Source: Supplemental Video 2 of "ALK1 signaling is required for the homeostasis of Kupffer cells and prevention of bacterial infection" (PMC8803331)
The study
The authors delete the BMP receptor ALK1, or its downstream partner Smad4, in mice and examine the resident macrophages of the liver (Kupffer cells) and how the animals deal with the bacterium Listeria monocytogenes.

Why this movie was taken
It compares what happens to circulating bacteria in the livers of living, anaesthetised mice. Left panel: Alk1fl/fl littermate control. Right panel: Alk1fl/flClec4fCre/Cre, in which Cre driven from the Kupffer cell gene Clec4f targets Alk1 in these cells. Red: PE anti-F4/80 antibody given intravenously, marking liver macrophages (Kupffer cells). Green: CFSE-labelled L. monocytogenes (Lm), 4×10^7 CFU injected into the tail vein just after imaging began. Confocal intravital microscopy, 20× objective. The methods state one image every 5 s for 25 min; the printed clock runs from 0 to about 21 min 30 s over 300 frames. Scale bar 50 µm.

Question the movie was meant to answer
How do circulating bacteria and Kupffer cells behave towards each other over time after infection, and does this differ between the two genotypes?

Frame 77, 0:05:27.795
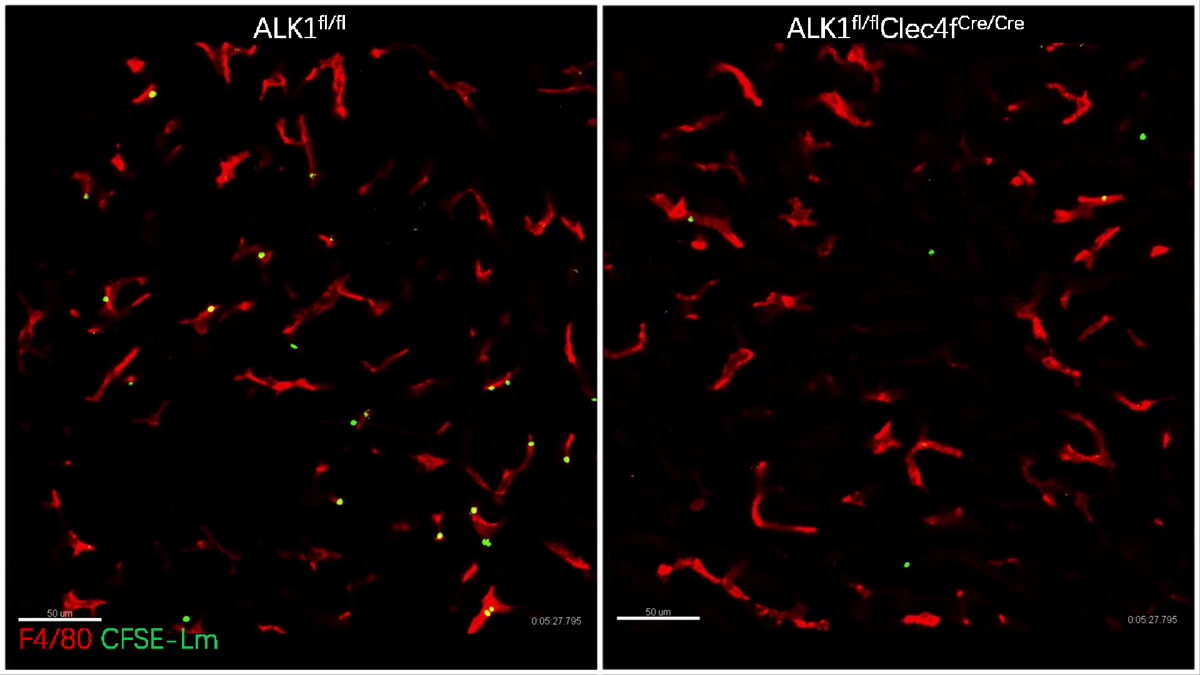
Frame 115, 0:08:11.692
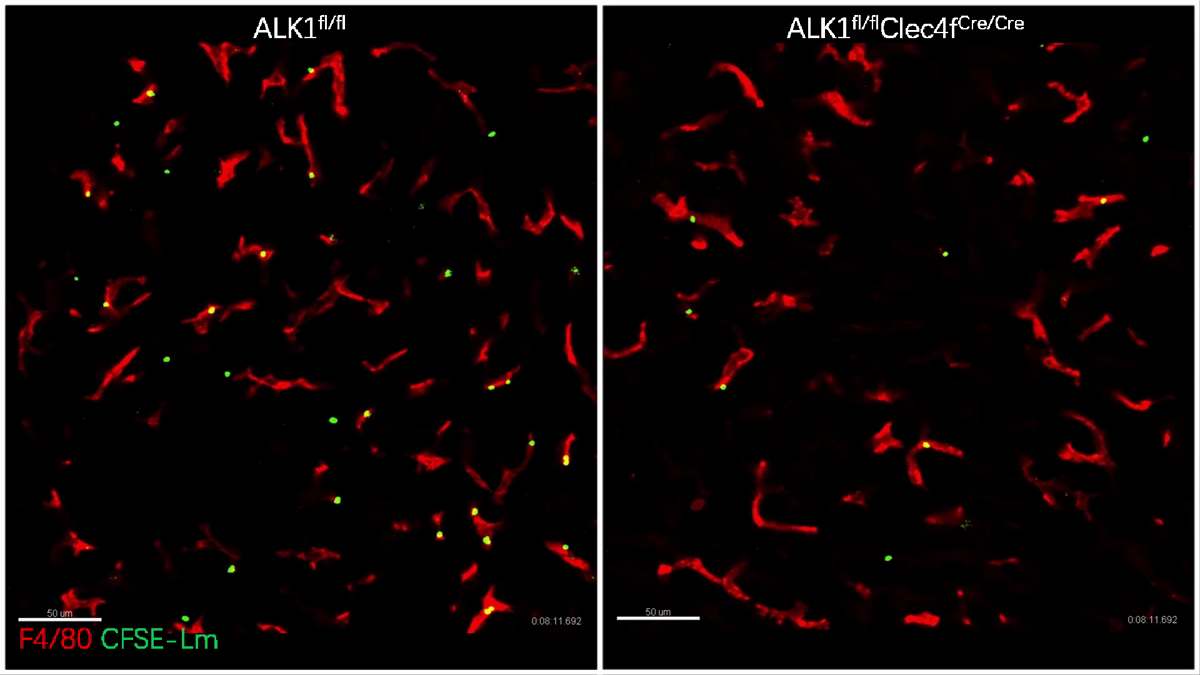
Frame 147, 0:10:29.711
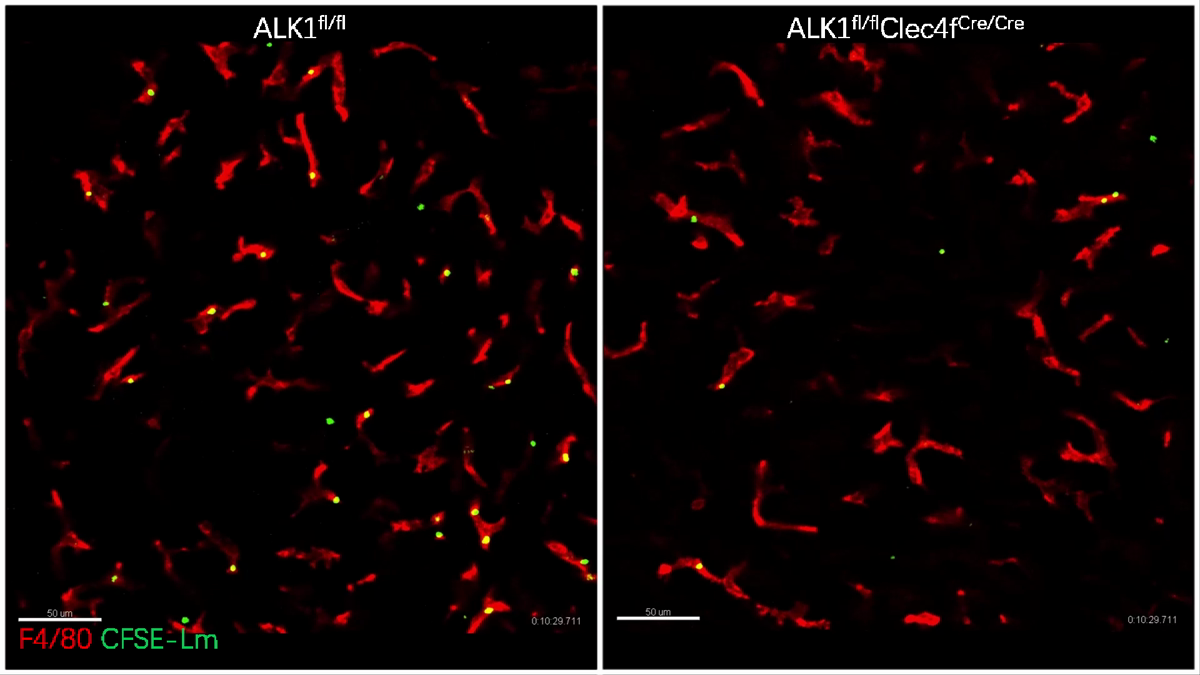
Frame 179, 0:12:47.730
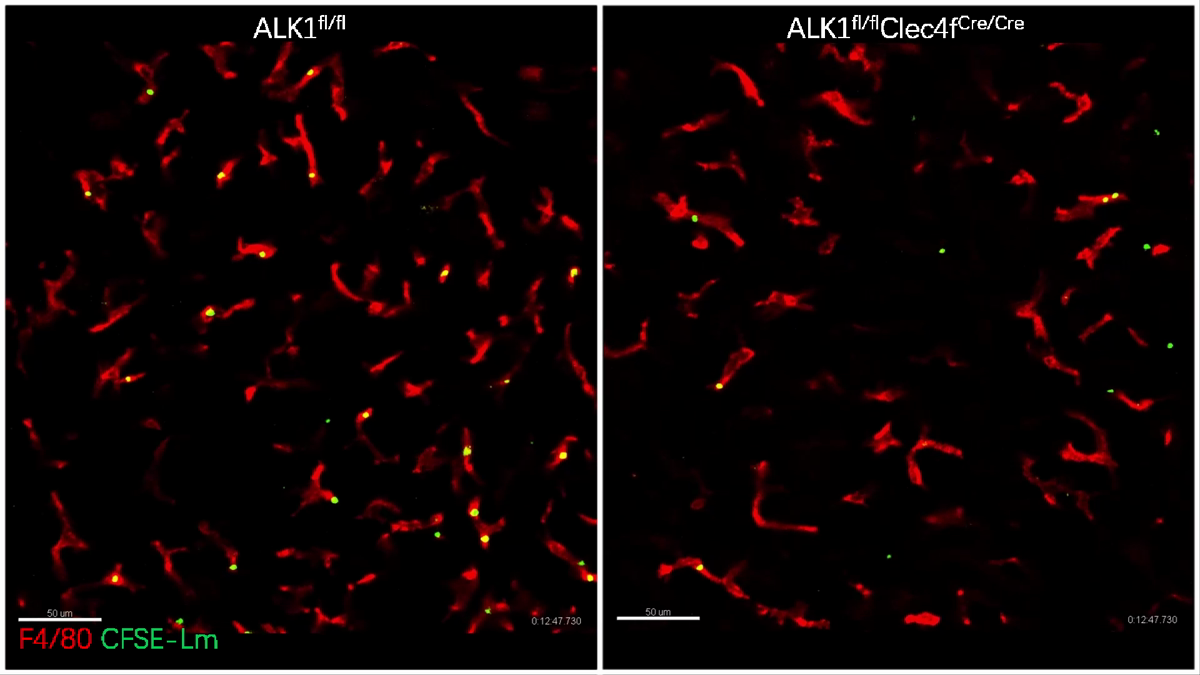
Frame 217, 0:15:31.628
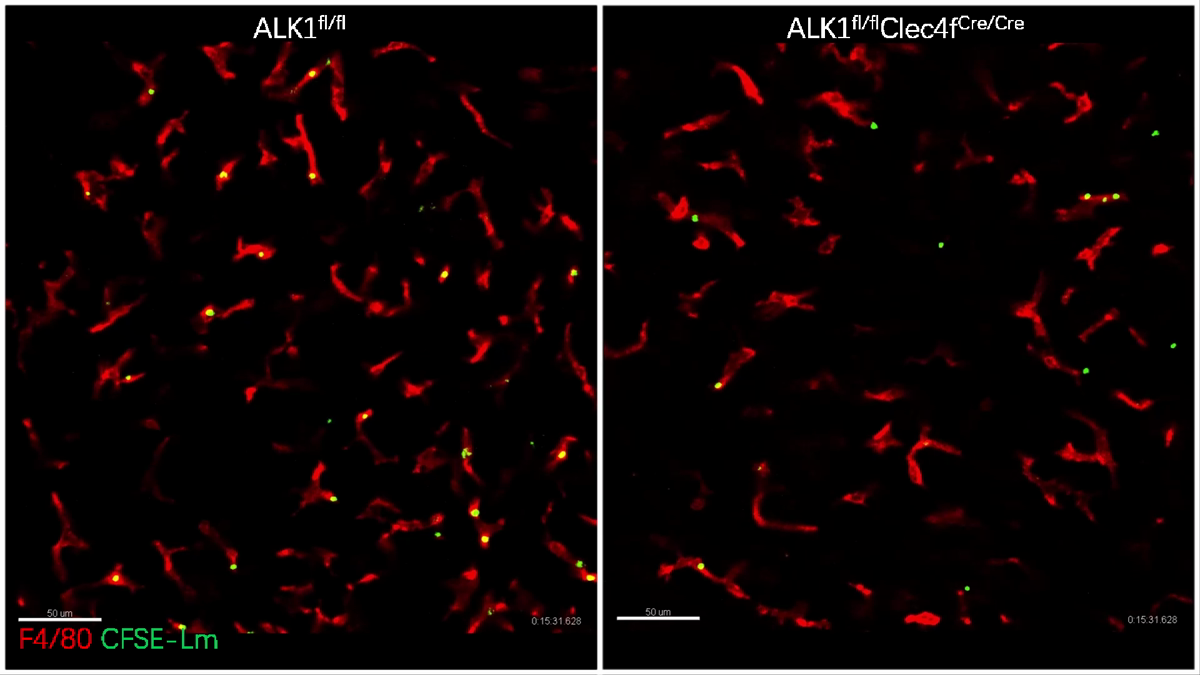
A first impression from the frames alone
One ALK1-targeted macrophage takes a row of three Listeria while most neighbours hold none: a possible escaper cell. Frames: this cell holds one bacterium from early on, a second from about 9:42 and a third from about 14:52. By 15:31 all three lie in a row along its process, and they make up a large share of the lasting catch in this field. Inference: if ALK1 loss weakens stable binding, an almost normal cell in the same blood could have escaped Cre or retained receptors. Local flow, a narrow sinusoid or chance could also concentrate the catch. If it is an escaper, the average for the targeted field understates the defect in truly ALK1-null cells.

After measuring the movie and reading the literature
One mutant-liver macrophage holds three Listeria; chance possible
In one liver whose macrophages were targeted for ALK1 loss, one of 49 macrophage-stained objects caught three of the eight bacteria that stuck to such objects, but that is close to what chance and cell size allow, and nothing in the movie shows whether this cell had escaped gene deletion.

The escaper claim needs a marker for ALK1, VSIG4 or Cre activity in the imaged cell, and capture counts from many fields. Neither exists in these movies, so the cause is untested.

What is seen is clear. Kupffer cells line the liver sinusoids and pull bacteria from flowing blood. In the Alk1fl/fl Clec4fCre/Cre panel, eight lasting bacteria sat on F4/80-positive objects by frame 225, against 40 in the control. Three of the eight were on one of 49 objects; five others held one each and 43 held none. The three arrivals are separate, at frames 34, 134-136 and 206-212, and form a row at frame 217. The row later dims as this region leaves focus.

In this field alone the row is close to chance. If all objects are equal targets, a triple is expected in 2% of trials; if larger objects are likelier targets, in 4-8.5% across thresholds. With the whole movie or a looser contact rule it is 10-23%. The object is fourth largest of 49 and may be two cells, though all three bacteria lie on its upper bar. Traffic of passing bacteria near it was above average, rank 8 of 49, which favours local flow, although objects with more traffic caught none or one. The row was also picked after being seen.

The other movies help only a little. In the Smad4fl/fl Vav1Cre panel one object held three of four or five captures over the whole movie (area p 0.001-0.004), but two of three or four in the matched window (0.035-0.106). That cell was noticed by eye first. The Alk1fl/fl Vav1Cre panel had one or two captures and cannot be tested. The three controls fit random filling after merging of track fragments.

The source paper makes uneven receptor levels plausible. VSIG4-positive cells remain in both Vav1Cre mutants (Fig. 7), and 12% of cells fall in Clec4F-positive gates in Cre/Cre mice (Fig. 2C). However, the text calls the Cre/Cre Kupffer cells Clec4F-negative, and that fraction may be the tail of one population. The paper plots only captures per field (Fig. 10D and Supplemental Fig. 8B).

I therefore favour chance and cell size (about 50%), over residual receptor (30%) and local flow (20%). Mosaic Kupffer cells and CRIg-dependent capture are both known. What is left as new is one per-object count. Restaining imaged fields for VSIG4 or a Cre reporter would decide it.

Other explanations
Residual-receptor macrophage (Cre escaper, heterozygous cell, or replacement cell with receptor): about 30% in the broad sense, about 12% for a Cre escaper with working ALK1. For: a discrete VSIG4+ population remains, about 33% in Alk1fl/fl Vav1Cre and 24% in Smad4fl/fl Vav1Cre (Fig. 7C-D); 10.3% + 2.0% fall in the Clec4F+ gates in the genotype of this movie (Fig. 2C); three controls not clustered. Against: the Cre/Cre Clec4F+ cells look like the tail of one population and the text says these Kupffer cells did not express Clec4F; F4/80 brightness is ordinary (rank 15 of 49); VSIG4 was measured in Vav1Cre mice, not in this genotype.
Local flow, narrow sinusoid or adhesion near an earlier bacterium: about 20%. For: all three lie on one thin bar; bacterium 2 moved along it before stopping; 4 transient bacteria near this object against a mean of 1.8 (89 over 49; rank 8), so traffic was above average. Against: objects with 5-9 transients caught 0-1; weighting by traffic still gives p 0.076. About 4.3 s per frame cannot measure flow.
Tracking artefact: excluded for this row (three arrivals seen).

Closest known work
Nearest: PMC8803331 (opened; source): mean capture defect per field, plus residual Clec4F+/VSIG4+ cells; it does not join the two per cell. Left as new: only the per-object count, one object with 3 of 8 captures in this field, with cause untested.
PMC6104815 (opened, passages): Zeb2+/- macrophages, including Kupffer cells, persist beside Zeb2-/- cells in Cre+ mice and outcompete them. Same: incomplete deletion gives mosaic Kupffer cells. Differs: other gene, no bacterial capture per cell in passages read.
PMC6783440 (opened, passages): CRIg-/- livers show dramatically reduced capture of Cryptococcus. Same: receptor-dependent capture under intravital imaging. Differs: fungus, whole-animal knockout.
PMC13722319 (opened, passages; review): CRIg supports capture under high flow.
PMC5684128 (abstract only): neutrophils differ in bacterial uptake; other cell type.

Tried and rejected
Unmerged tracks gave false high counts: a triple at (568,321) in the Smad4 panel, one spot already present at frame 20, and 4-counts in the video 1 and 3 controls (p 0.11 and 0.35). With merging, video 1 control has no object above 2, and video 3 control at most 3 with area p >=0.91.
My first comparison used different time windows for the two mutant fields. With matched windows the Smad4 result weakens to area p 0.035-0.106.
I first called traffic near the named object unremarkable; it was above average (rank 8 of 49), which favours the flow rival.
Simulation: P(>=3 of 8) is 0.021 with equal cells, 0.07-0.08 with 6-12% of cells five times better, and about 0.20 with ten times better: it would not be the usual outcome even with escapers.
Control downsampled to 8 captures gives a triple 1.8% of the time, but it has 76 objects, so it is not a matched test.
In the Smad4 panel a second object at (390,207) may hold several unresolved bacteria; the code counts one, so the concentration on the first object may be overstated there.

